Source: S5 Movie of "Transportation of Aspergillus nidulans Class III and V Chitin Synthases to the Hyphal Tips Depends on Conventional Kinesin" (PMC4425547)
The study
The authors film two GFP-tagged chitin synthases, ChsB (class III) and CsmA (class V), in living hyphae of the filamentous fungus Aspergillus nidulans. They compare wild type with strains lacking kinesin-1 (kinA) or kinesin-3 (uncA), two motors that move along microtubules, to study how the enzymes are distributed and transported.

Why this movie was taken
It is the wild-type reference for CsmA, to be compared with the kinesin-deletion strains and used for kymographs of the region within 30 µm of the tip. GFP is fused to the N-terminus of CsmA and expressed from the alcA promoter in glycerol medium. It is a single wide-field fluorescence channel; the display appears inverted, so darker means more GFP. One panel shows one hypha lying horizontally, with its tip at the right. The frame interval is 200 ms and the printed clock, in seconds, runs from 0 to 59.811. Scale bar 5 µm (the labels are rotated).

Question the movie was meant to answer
Where is GFP-CsmA along a wild-type hypha, and does any of the signal move within a minute; if so, in which direction, where and how fast?

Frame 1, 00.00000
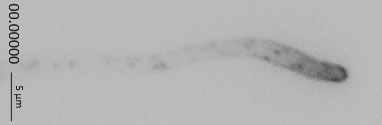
A fungal hypha grows at its tip, where secretory vesicles fuse with the apical membrane and chitin synthases build the chitin of the new wall. CsmA is a class V chitin synthase, a multi-pass membrane protein with a myosin motor-like domain at its N-terminus. Other work shows that this domain binds actin and helps hold the enzyme near the tip. The enzyme must therefore travel on membranes: in filamentous fungi, kinesins on microtubules generally cover the long distances, while actin and myosin act close to the apex. The movie asks whether any GFP-CsmA is seen travelling in wild type, the baseline for losing kinesin-1 or kinesin-3.

At time zero, CsmA is strongly polarised. GFP is densest in the last 5–6 µm, along the edge of the dome as well as inside it, which fits enzyme at the plasma membrane plus a pool of vesicles beneath, though wide-field blur mixes the two. The signal falls off over roughly the next 5 µm, where a few discrete spots sit in the cytoplasm or near the cortex. Farther back, only faint patches remain, up to about 33 µm from the tip; these could be endomembranes, vacuoles or autofluorescence. A single frame cannot show which spots are moving carriers, and alcA-driven expression may alter how much CsmA lies away from the tip.

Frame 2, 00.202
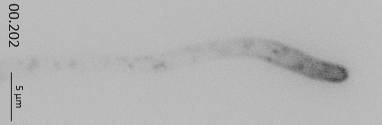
CsmA's overall distribution holds over this single 0.2 s step. The apical pool keeps its shape and density, as expected: tip growth would add only nanometres in this time, and delivery and removal of a few vesicles would not visibly alter so large a pool.

Farther back, the cytoplasmic membranes show at most small changes. The clearest spot, about 8 µm behind the tip, shifts by less than 0.2 µm, and the one near the cortex beside it looks fainter and more drawn out. About 20–24 µm back, faint signal seems rearranged along one side of the hypha, while the denser patch at about 19 µm stays put. A kinesin-driven carrier moving at 2–3 µm/s, a plausible speed for fungal motors, would cover roughly 0.5 µm between frames, so these spots are more likely jiggling, tethered or drifting through focus. Faint carriers could still go unnoticed, and no directed run can be assigned from two frames.

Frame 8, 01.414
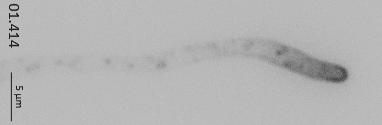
CsmA-bearing membranes now travel as well as jiggle, while the apical pool that supplies wall building stays in place. Far from the tip, a small spot runs rearward from about 20.5 to 24.7 µm in 1.2 s. It passes the compartment near 22.5 µm and stops where a membrane spot then stands out. At roughly 3.4 µm/s this is motor speed, and the direction would suit dynein on microtubules whose plus ends face the tip, though no motor is labelled. The patch at about 19 µm remains put, so the cytoplasm is not simply flowing.

The clearest spot, about 8 µm behind the tip, creeps forward by roughly 0.4–0.5 µm over the same time and ends in an irregular cluster. That is slow for a motor run, so it is probably drift or intermittent pulling of an endomembrane.

Near the cortex, the spot about 8 µm back disappears from its starting place as signal gathers on the same side about 6 µm back. Intermediate positions suggest a tipward run of roughly 1.5–2 µm/s, which would make this carrier more than the jiggling I favoured earlier. But a neighbouring spot about 5 µm back also appears to shift rearward, so their identities could be confused.

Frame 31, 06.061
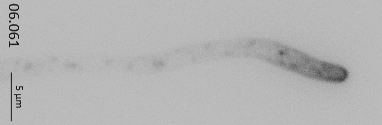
Most CsmA-bearing compartments stay confined over these 4.6 s, but the membrane that had just arrived about 24.7 µm back sends part of its signal onward. Between about 3.6 and 5.7 s a small spot moves rearward from roughly 25 to 28 µm, at about 1.6 µm/s, and reaches the membrane there, while a fainter remnant stays behind. The stop was therefore a pause on the way, and the onward step again looks motor-driven. One carrier may have divided, or two may have overlapped.

The clearest spot behind the tip moves by no more than about 0.2 µm and tightens from an irregular cluster into a compact dot. Its earlier creep did not become sustained transport. Near the cortex, the signal about 6 µm back gives way to separate spots at roughly 5.5 and 7 µm. These reshuffle repeatedly, perhaps through short carrier movements or changes in focus, and I cannot link them into one track.

A faint spot about 30 µm from the tip shifts rearward by some 0.6 µm within the first 0.8 s, then nearly stops, consistent with a brief pull. The patch at 19 µm stays near its site, and the apical pool persists without measurable tip advance.

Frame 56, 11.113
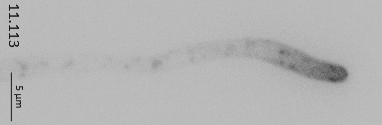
CsmA-bearing carriers now shuttle along the cortex near the tip and move rearward in the distal hypha, while the wall-building apex stays fixed. One cortical spot can be followed without a gap. It leaves about 7 µm behind the tip at 9.1 s, reaches the rear edge of the apical pool, about 5 µm back, at 10.3 s, then turns at once and is back near 6 µm by the end. Its fastest phase, near 2.5 µm/s, fits a motor-driven carrier rather than a fixed site changing focus. It touches the pool but does not visibly stay there.

Far from the tip, the carrier that had reached about 28 µm moves on to roughly 29.6 µm by 7.1 s, pauses for about 2 s, then travels past 32 µm by 10.9 s at about 1.7 µm/s, where it overlaps the patch at 33 µm. That patch stretches and rounds up about 0.5 µm farther back, perhaps partly because of the arrival.

Other compartments only creep the same way: the faint spot about 30 µm back moves by roughly 0.9 µm in 4 s, and the patches at 19 and 22 µm shift by 0.2–0.35 µm. Slow cytoplasmic drift or intermittent towing could explain this slower part. The clearest subapical spot remains tethered, and the tip does not measurably advance.

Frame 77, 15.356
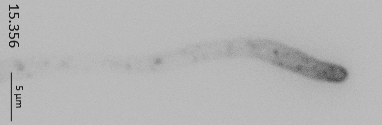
The cortical CsmA carrier completes its trip away from the pool, and a second fast tipward run follows. The returning spot covers the stretch from about 6 to 7.5 µm behind the tip in 0.4 s and stops beside the clearest subapical spot. From about 13.1 s the cortical signal there separates in two: one part stays, while the other runs from about 7 to 5 µm in 1.2 s, roughly 1.7 µm/s. It stops at the rear edge of the apical pool and remains there. The successive positions fit a motor-driven carrier and make refocusing unlikely, though I cannot tell whether it is the same membrane as before.

The clearest spot, which I called tethered, slips rearward by about 0.6 µm, mostly in the last 1.5 s, so it is probably only loosely held.

In the distal hypha, compartments move independently. The spot that had crept to about 31 µm goes slightly farther by 13.4 s and then slides back by roughly 0.5 µm, while one near 29 µm creeps rearward by about 0.5 µm, as does the 33 µm patch by about 0.4 µm. The 19 µm patch becomes a compact dot with at most 0.2 µm of tipward shift. Bulk cytoplasmic drift alone therefore looks less likely than local towing. The tip does not measurably advance.

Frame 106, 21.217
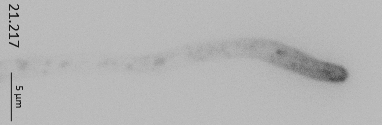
The distal CsmA-bearing compartments stop creeping away from the tip in this interval, so the slow rearward movement followed in earlier notes was a temporary episode rather than steady transport. The spots about 29 and 31 µm back stay within roughly 0.2 µm of their starting places, and the 33 µm patch changes shape and shifts tipward by only about 0.25 µm. Bulk rearward flow is now less likely still; brief towing that ends, or slackening membranes, is a better guess.

The clearest subapical spot holds its place for about 4 s, then moves tipward by 0.3–0.5 µm, nearly undoing its earlier rearward slip. Such back-and-forth fits a loosely held endomembrane, perhaps pulled by opposing motors. Beside it, a cortical spot creeps tipward from about 7.4 to 6.1 µm behind the tip between 17.4 and 21 s. At 0.3–0.4 µm/s this is far slower than the earlier cortical runs, so the membrane is probably held back or towed intermittently. The apical pool persists without measurable tip advance.

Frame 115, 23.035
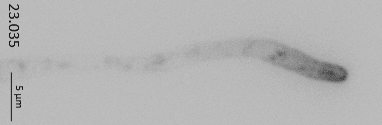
The cortical CsmA carrier turns round and runs away from the tip. After its slow creep it covers the distance from about 6.1 to 8.6 µm in roughly 0.8 s, ending at 22.2 s, near 3 µm/s. It stops beside the clearest subapical spot, roughly 1 µm farther from the tip and nearer the opposite cortex, then edges tipward by only a few tenths of a micrometre while its neighbour barely moves. A dynein-driven step that ends in a tether is a fair guess. The visible approach argues against a membrane simply coming into focus there.

Far behind, a faint spot sets out toward the tip from about 32 µm at 22.2 s and is near 31 µm by the end, at roughly 2 µm/s; it is too early to call this a long run.

The other distal membranes rearrange in place. The 33 µm patch tightens without travelling, a small spot about 31 µm back fades, and the compact dot at 19 µm spreads into an oblique, irregular patch, as flexible endomembranes do when they turn or deform. The slow rearward creep does not resume, and the apical pool persists without measurable tip advance.

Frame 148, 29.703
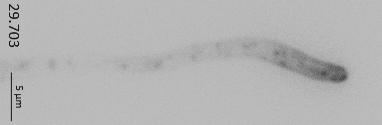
A CsmA carrier makes a very long run toward the tip, the strongest sign so far of processive transport. The faint spot that had set out earlier passes about 31 µm at the start, 25.5 µm at 24.8 s and 19 µm at 27.1 s, and is near 13.5 µm at the end. It covers about 18 µm in 6.7 s, roughly 2.7 µm/s, and passes each anchored compartment without stopping. This suits a kinesin on microtubules; the steady pace favours one carrier, although a swap during an overlap cannot be excluded.

Other membranes go the opposite way. One runs from about 10.7 to 15.8 µm between 26.1 and 27.7 s, near 3 µm/s, and another leaves 25 µm at about 27.7 s and reaches 28.5 µm by 29.5 s. Such two-way traffic cannot be bulk flow.

Slower changes continue around them. The spot about 29 µm back moves rearward by roughly 1 µm over 3.4 s and meets its neighbour, which may be fusion or overlap. The 33 µm patch stretches and recoils, and the spot near 23 µm slips rearward by about 0.5 µm. The clearest subapical spot holds its place, while its cortical companion sets off tipward from about 8 to 7 µm at the end. The apical pool persists without measurable tip advance.

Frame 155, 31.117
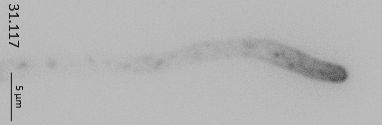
A distal CsmA carrier that had run rearward now turns round and makes a fast tipward run. The small, faint spot about 28.5 µm back barely moves until about 30.3 s. It then advances through successive positions by about 2 µm in 0.8 s, to roughly 26.5 µm from the tip. At about 2.4 µm/s, the run fits a kinesin on microtubules, though the movie cannot say which one. A pause followed by reversal suggests that one membrane can engage motors of both directions. The compact dot about 30 µm back stays put and the 33 µm patch only tightens, so flow is unlikely.

The carrier that came the long way toward the tip seems to stop near 13.5 µm and slip back by about 1 µm, so even that run does not carry it to the apex here.

Near the cortex, the companion of the clearest spot continues tipward from about 7 to 6 µm back in roughly 0.4 s, slows near 5.5 µm, then slips back slightly, like the earlier cortical runs that ended at the pool's rear edge. The clearest subapical spot holds its place. Inside the apical pool, a denser spot about 2.5 µm back disperses or leaves focus.

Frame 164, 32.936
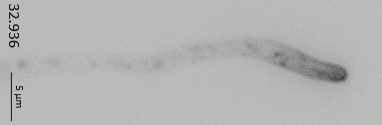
The carrier that made the fast tipward run stops and then turns back, so this CsmA-bearing membrane can move both ways. It continues from roughly 26.5 to 25.2 µm behind the tip, mostly in the first 0.4 s, lingers, then slips rearward and ends near 26 µm. The reversal starts slowly, but its last step, about 0.5 µm in 0.2 s, is motor-like. Kinesin losing out to dynein is a reasonable guess; recoil on a tether, or confusion with another faint spot, could also explain it.

Near the cortex, the spot I followed tipward retreats by roughly 0.6 µm within 0.4 s, then creeps slightly farther back beside the still-fixed clearest spot. Its earlier advance therefore did not visibly deliver it to the apex.

The dot about 30 µm back fades and stretches to about 1.5 µm by the end, weakening the case that the spots converging there had fused. The 33 µm patch barely moves, and the apical pool persists without measurable tip advance.

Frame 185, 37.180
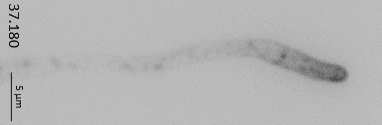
The CsmA carrier that reversed earlier now shuttles, and ends with its fastest rearward step. It moves rearward from about 26 to 27.3 µm behind the tip by 34.5 s, at slightly under 1 µm/s, then runs tipward again to about 25.2 µm within roughly 1 s. It turns there almost without pausing, and retreats to about 28 µm, the last 2 µm in 0.8 s. The unbroken zigzag makes a swap between faint spots less likely. Phases of 2–2.5 µm/s in both directions fit kinesin and dynein alternating on one membrane better than recoil on a tether.

The stretched dot about 30 µm back resolves into two spots about 1.3 µm apart, which gradually close up again. The earlier convergence was therefore probably overlap or tethering, not fusion. The 33 µm patch creeps tipward by about 0.5 µm.

The clearest subapical spot holds until about 36.4 s, then darkens and jumps tipward by roughly 0.6 µm as its cortical neighbour weakens; a local pull or overlap could explain this. The apical pool persists without measurable tip advance.

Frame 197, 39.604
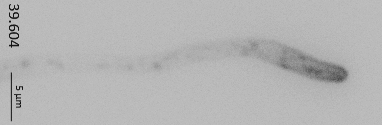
The clearest subapical CsmA membrane, held about 8 µm behind the tip since the start, breaks away and travels rearward. From near 7.5 µm at 37.4 s it passes about 8 µm at 38 s and 9 µm at 38.6 s, and is close to 11 µm by the end. It speeds up from about 1 to 2 µm/s as it goes, as a motor pulling a loosely held membrane free might do; dynein is a reasonable guess from the direction. It crosses a spot that stays near 10 µm, where its identity is least certain.

Far behind, the shuttling carrier reverses again and makes a second fast tipward run. The faint spot about 28 µm back first slips rearward to roughly 28.8 µm, beside the stretched membrane near 30 µm. It then returns tipward, slowly at first, and covers the last 2 µm or so in 0.8 s, ending about 25 µm from the tip. This gradual start and final pace near 2.5 µm/s resemble the earlier run, so kinesin winning over an opposing motor is a good guess, although no motor can be named. The membrane near 30 µm stretches without following and the 33 µm patch stays put, which argues against flow.

The apical pool persists without measurable tip advance, and the distal carrier remains far from it.

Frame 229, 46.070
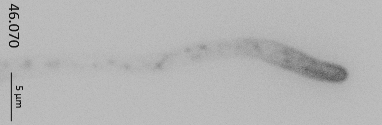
The CsmA membrane that broke away from the subapical region keeps travelling away from the tip, then turns back. It goes from about 11 to 15.5 µm by 41.8 s, at roughly 2.3 µm/s, lingers until 43 s, moves on to about 18 µm at 44 s, then returns to about 15.5 and finally 14.8 µm. It stops short of the anchored compartment at 19 µm. This out-and-back path suits dynein followed by kinesin on one membrane, although no motor is labelled.

Two more carriers move in the distal hypha. The one running tipward reaches about 23 µm at 40.6 s, reverses, and settles near 26 µm by 43.6 s. A fainter spot travels rearward from about 19 to 24.7 µm between 42.4 and 45.2 s, near 2.1 µm/s, passing the compartment at 22.5 µm.

The compartment at 19 µm itself stays anchored but ends with an oblique strand reaching tipward, as a stretched endomembrane might, and the 30 and 33 µm membranes barely move. The cortical spot near 6.7 µm fades, and denser patches within the apical pool even out, through dispersal or refocusing. The tip does not measurably advance.

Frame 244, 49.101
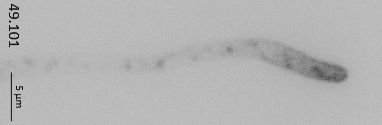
The CsmA carrier that had travelled rearward now makes a sustained advance toward the tip. Its compact spot passes through successive positions from about 14.8 to 12.1 µm behind the tip in 3 s. Progress is uneven, with stretches near 1.2 µm/s separated by slower ones at 0.3–0.4 µm/s. The track fits a kinesin interrupted by pauses or opposing pull better than refocusing. A neighbouring patch near 15.7 µm hardly moves, while a fainter spot seems to slip rearward from about 16.4 to 17.8 µm, so local transport is more likely than flow. The carrier has not reached the apex.

Meanwhile membrane also leaves the rear of the apical pool. Along one side, a faint spot runs from about 4 to 8 µm behind the tip between 46.1 and 47.7 s, near 2.6 µm/s, as dynein-driven retrieval of CsmA might look. Inside the pool, a denser patch gathers 2–3.5 µm back, through vesicle clustering or refocusing, but no arriving carrier is visible. The tip does not measurably advance.

The compartment at 19 µm stays anchored as its tipward strand fades. The spot near 24 µm edges tipward and is then lost, perhaps overlapping its neighbour near 22.5 µm; the 30 and 33 µm membranes stay put.

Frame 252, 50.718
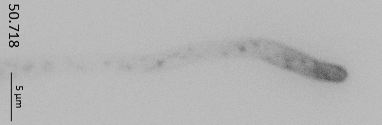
The CsmA carrier approaching the tip continues forward, but still by stop-and-go movement. Its compact spot advances from about 12.1 to 11.6 µm behind the apex in 0.8 s, briefly becomes faint and smeared, then reappears near 10.8 µm by 50.5 s and pauses. The implied rate of about 1.4 µm/s in the second part suits a motor-driven step, though focus loss makes the identity less certain. It stops close to the spot at 9.5 µm without visibly joining it, so delivery to the apex remains unseen.

At the same time, fainter distal membranes go the other way. One slips from about 26.7 to 28.2 µm back in 1 s, halts briefly, and by the end has already turned tipward. Another emerges beside the 22.5 µm compartment and retreats from roughly 23.6 to 24.7 µm, supporting my guess that the lost spot was overlapping its neighbour. Opposite movements around the anchored 19 µm compartment fit local bidirectional transport.

The dense patch in the apical pool evens out, through dispersal or refocusing; the tip does not measurably advance.

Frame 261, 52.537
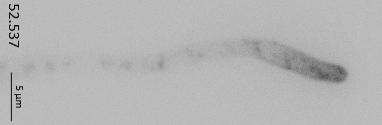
The CsmA carrier resumes its tipward advance after the pause and reaches the spot it had stopped behind. It covers about 0.6 µm in 0.4 s, then creeps from roughly 10 to 9.3 µm behind the apex. The two spots become one streak across the hypha, which could be tethering, fusion or wide-field overlap. The slowing may mean a handover or a local trap, but the carrier is still outside the apical pool, so no delivery is seen.

Farther back, one faint carrier reverses twice within a few seconds. It finishes the tipward run it had begun, from about 27.5 to 26.2 µm in 0.6 s, then turns and retreats to roughly 28.6 µm in 1.2 s, a dynein-like 2 µm/s. Comparable speeds in both directions suit kinesin and dynein taking turns on one membrane. Another spot, distinct near 14.8 µm by 51.9 s, slips to 15.2 µm; it may have come from the faint signal near 12.5 µm, but I cannot trace that path securely. The compartments at 19, 22.5, 30 and 33 µm hold their places, so flow does not explain these moves. The apical pool persists without measurable tip advance.

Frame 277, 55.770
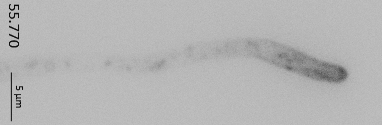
The CsmA carrier passes the spot it had overlapped and continues toward the tip. It slides from about 10 to 9 µm behind the apex by 53.1 s, pauses for about 1 s, then covers roughly 1.5 µm in 0.8 s and stops near 7.5 µm at 55.1 s, beside the persistent cortical spot. The other spot stays behind near 10 µm, so the contact was overlap or brief tethering rather than fusion. The carrier has come back almost to where it sat before it left, about 18 s ago. That out-and-back trip suggests that this subapical site holds the membrane, perhaps by a tether to the cortex or actin. It still lies outside the apical pool, so no delivery is seen.

Behind it, the spot that had begun retreating slips from about 15.2 to 16.2 µm in 0.6 s, then weakens near there. The compartment at 19 µm again stretches, this time rearward into an oblique strand reaching 20 µm, as an anchored endomembrane might when pulled. The membrane that had retreated to about 24.7 µm tightens into a dot and stalls, while its neighbour at 22.5 µm fades. The 30 and 33 µm membranes barely move, and the tip does not measurably advance.

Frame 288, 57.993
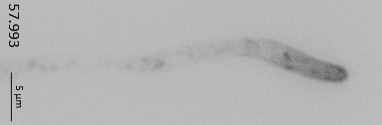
The membrane that had retreated and stalled about 24.7 µm behind the tip reverses and makes a sustained tipward run, fainter carriers having done so before it but none so easy to follow. This CsmA carrier barely moves for 0.4 s, speeds up, passes the 22.5 µm site without stopping, and ends near 20.8 µm beside the anchored 19 µm compartment. It covers almost 4 µm in 1.8 s, about 2–2.5 µm/s once under way, a pace that suits a kinesin on microtubules. Because its position could be followed throughout, refocusing is a poor explanation. Merging with the anchored compartment, or passing it, is not yet visible.

The distal membranes do not follow: the one at 28.6 µm creeps tipward by only about 0.5 µm and fades, while the patch near 30 µm separates into two spots, so flow is unlikely.

Nearer the tip, the carrier that came back to about 7.5 µm edges forward by some 0.6 µm and becomes denser beside the cortical spot, probably held there or slowly towed. It does not visibly enter the apical pool, and the tip does not measurably advance.

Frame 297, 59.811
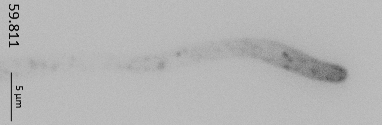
The CsmA carrier that had reached the anchored 19 µm compartment appears to pass it rather than merge. It overlaps that compartment for about a second, then a compact spot emerges on its tipward side, about 18.5 µm behind the tip, and ends near 17.3 µm while the anchored compartment stays behind. The pace stays near 2–2.3 µm/s across the overlap, as for one kinesin-driven carrier continuing its run, although a new carrier budding from the compartment is possible. The 30 and 33 µm membranes stay put, so flow is unlikely.

At the same time, another membrane leaves the rear of the apical pool. A small spot that was about 6 µm back at 58 s runs along the cortex to about 10 µm by 59.6 s, near 2.5 µm/s, as dynein-driven retrieval might look. The held membrane 6–7 µm back stretches into an oblique streak beside the fixed cortical spot.

Over the minute, wild-type CsmA forms an apical pool that persists while dimming by about a seventh, plus tethered membranes and a modest number of carriers running both ways, mostly at 2–3 µm/s. Some reach the pool's rear edge or leave it, but none is seen going deeper, and the tip shows no measurable advance.

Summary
The hypha holds CsmA where wall is built, at its tip. Throughout 0–59.8 s, GFP-CsmA is densest in the last 5–6 µm, probably as plasma-membrane enzyme plus vesicles beneath. The pool persists but dims by about a seventh, while signal 16–21 µm back rises; bleaching alone would not do both. The tip advances by less than about 0.1 µm in the minute. Growing A. nidulans hyphae extend near 1 µm/min (PMC5880334), and the hypha in the study's S1 movie advances measurably in 30 s, so this one was hardly elongating while filmed. Compartments near 19, 30 and 33 µm stretch or creep but stay anchored.

Against this background, carriers move fast in both directions from the first second. One runs rearward at 0.2–1.4 s. A faint one travels about 20 µm tipward between 22 and 30 s. A distal carrier zigzags from 27 to 53 s. Cortical spots shuttle between 5 and 8 µm at 9–15, 21–22 and 29–31 s. The clearest subapical spot leaves at 37.4 s, turns near 18 µm at 44 s and is back by 55.1 s. The brightest long run, from 56 s, passes the 19 µm compartment. Neighbours moving differently rule out bulk flow and fit motors on microtubules.

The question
The movie answers most of it. Location is clear: a strong apical pool, with sparse spots and patches back to about 33 µm (0, 15.356, 32.936, 49.101 and 59.811 s). Some signal does move, tipward and rearward, from the pool's rear edge to beyond 30 µm, with fast phases mostly at 2–3 µm/s. A related class V synthase moves at about 2 µm/s in Zymoseptoria, and its long-range motility needs microtubules (PMC7967022). The best evidence is the run from 56 to 59.811 s, the long run before 29.703 s and the trip between 37.180 and 55.770 s. Delivery deeper into the apical pool is not seen, since dense signal there would hide single carriers. Wild type alone cannot identify the motor, and faint spots can be confused where they overlap.

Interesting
1. Carriers pause and reverse (27–53 and 37–55 s). Kinesin and dynein may share one CsmA membrane, as they do on fungal early endosomes, which kinesin-3 and dynein move both ways (PMC4148197). Some of these carriers may therefore be endosomes rather than secretory vesicles. Reversal is well supported, the organelle is a guess. Endosome and secretory-vesicle markers, with kymographs in both kinesin mutants and after conditional dynein loss, would test this.

2. The 19 µm compartment stays anchored while extending strands (46.1 and 55.8 s), and carriers go past it in both directions. Most probably they only overlap it in passing, but docking or budding is possible. Golgi, endosome and vacuole markers, with photoactivated CsmA, would distinguish these.

3. Carriers touch the pool's rear edge (10.3 and 14.4 s) and others leave it rearward (46–48 and 57.6–59.6 s), as the pool dims. Retrieval may have outpaced delivery in a tip that was not growing. ChsB, the class III enzyme, is recycled by endocytosis in a subapical collar (PMC5880334); CsmA might be too. This is a guess, since focus could change the pool's brightness. Bleaching the pool in growing and stalled tips, with and without actin or endocytosis inhibition, and expressing CsmA from its native promoter, would test it.

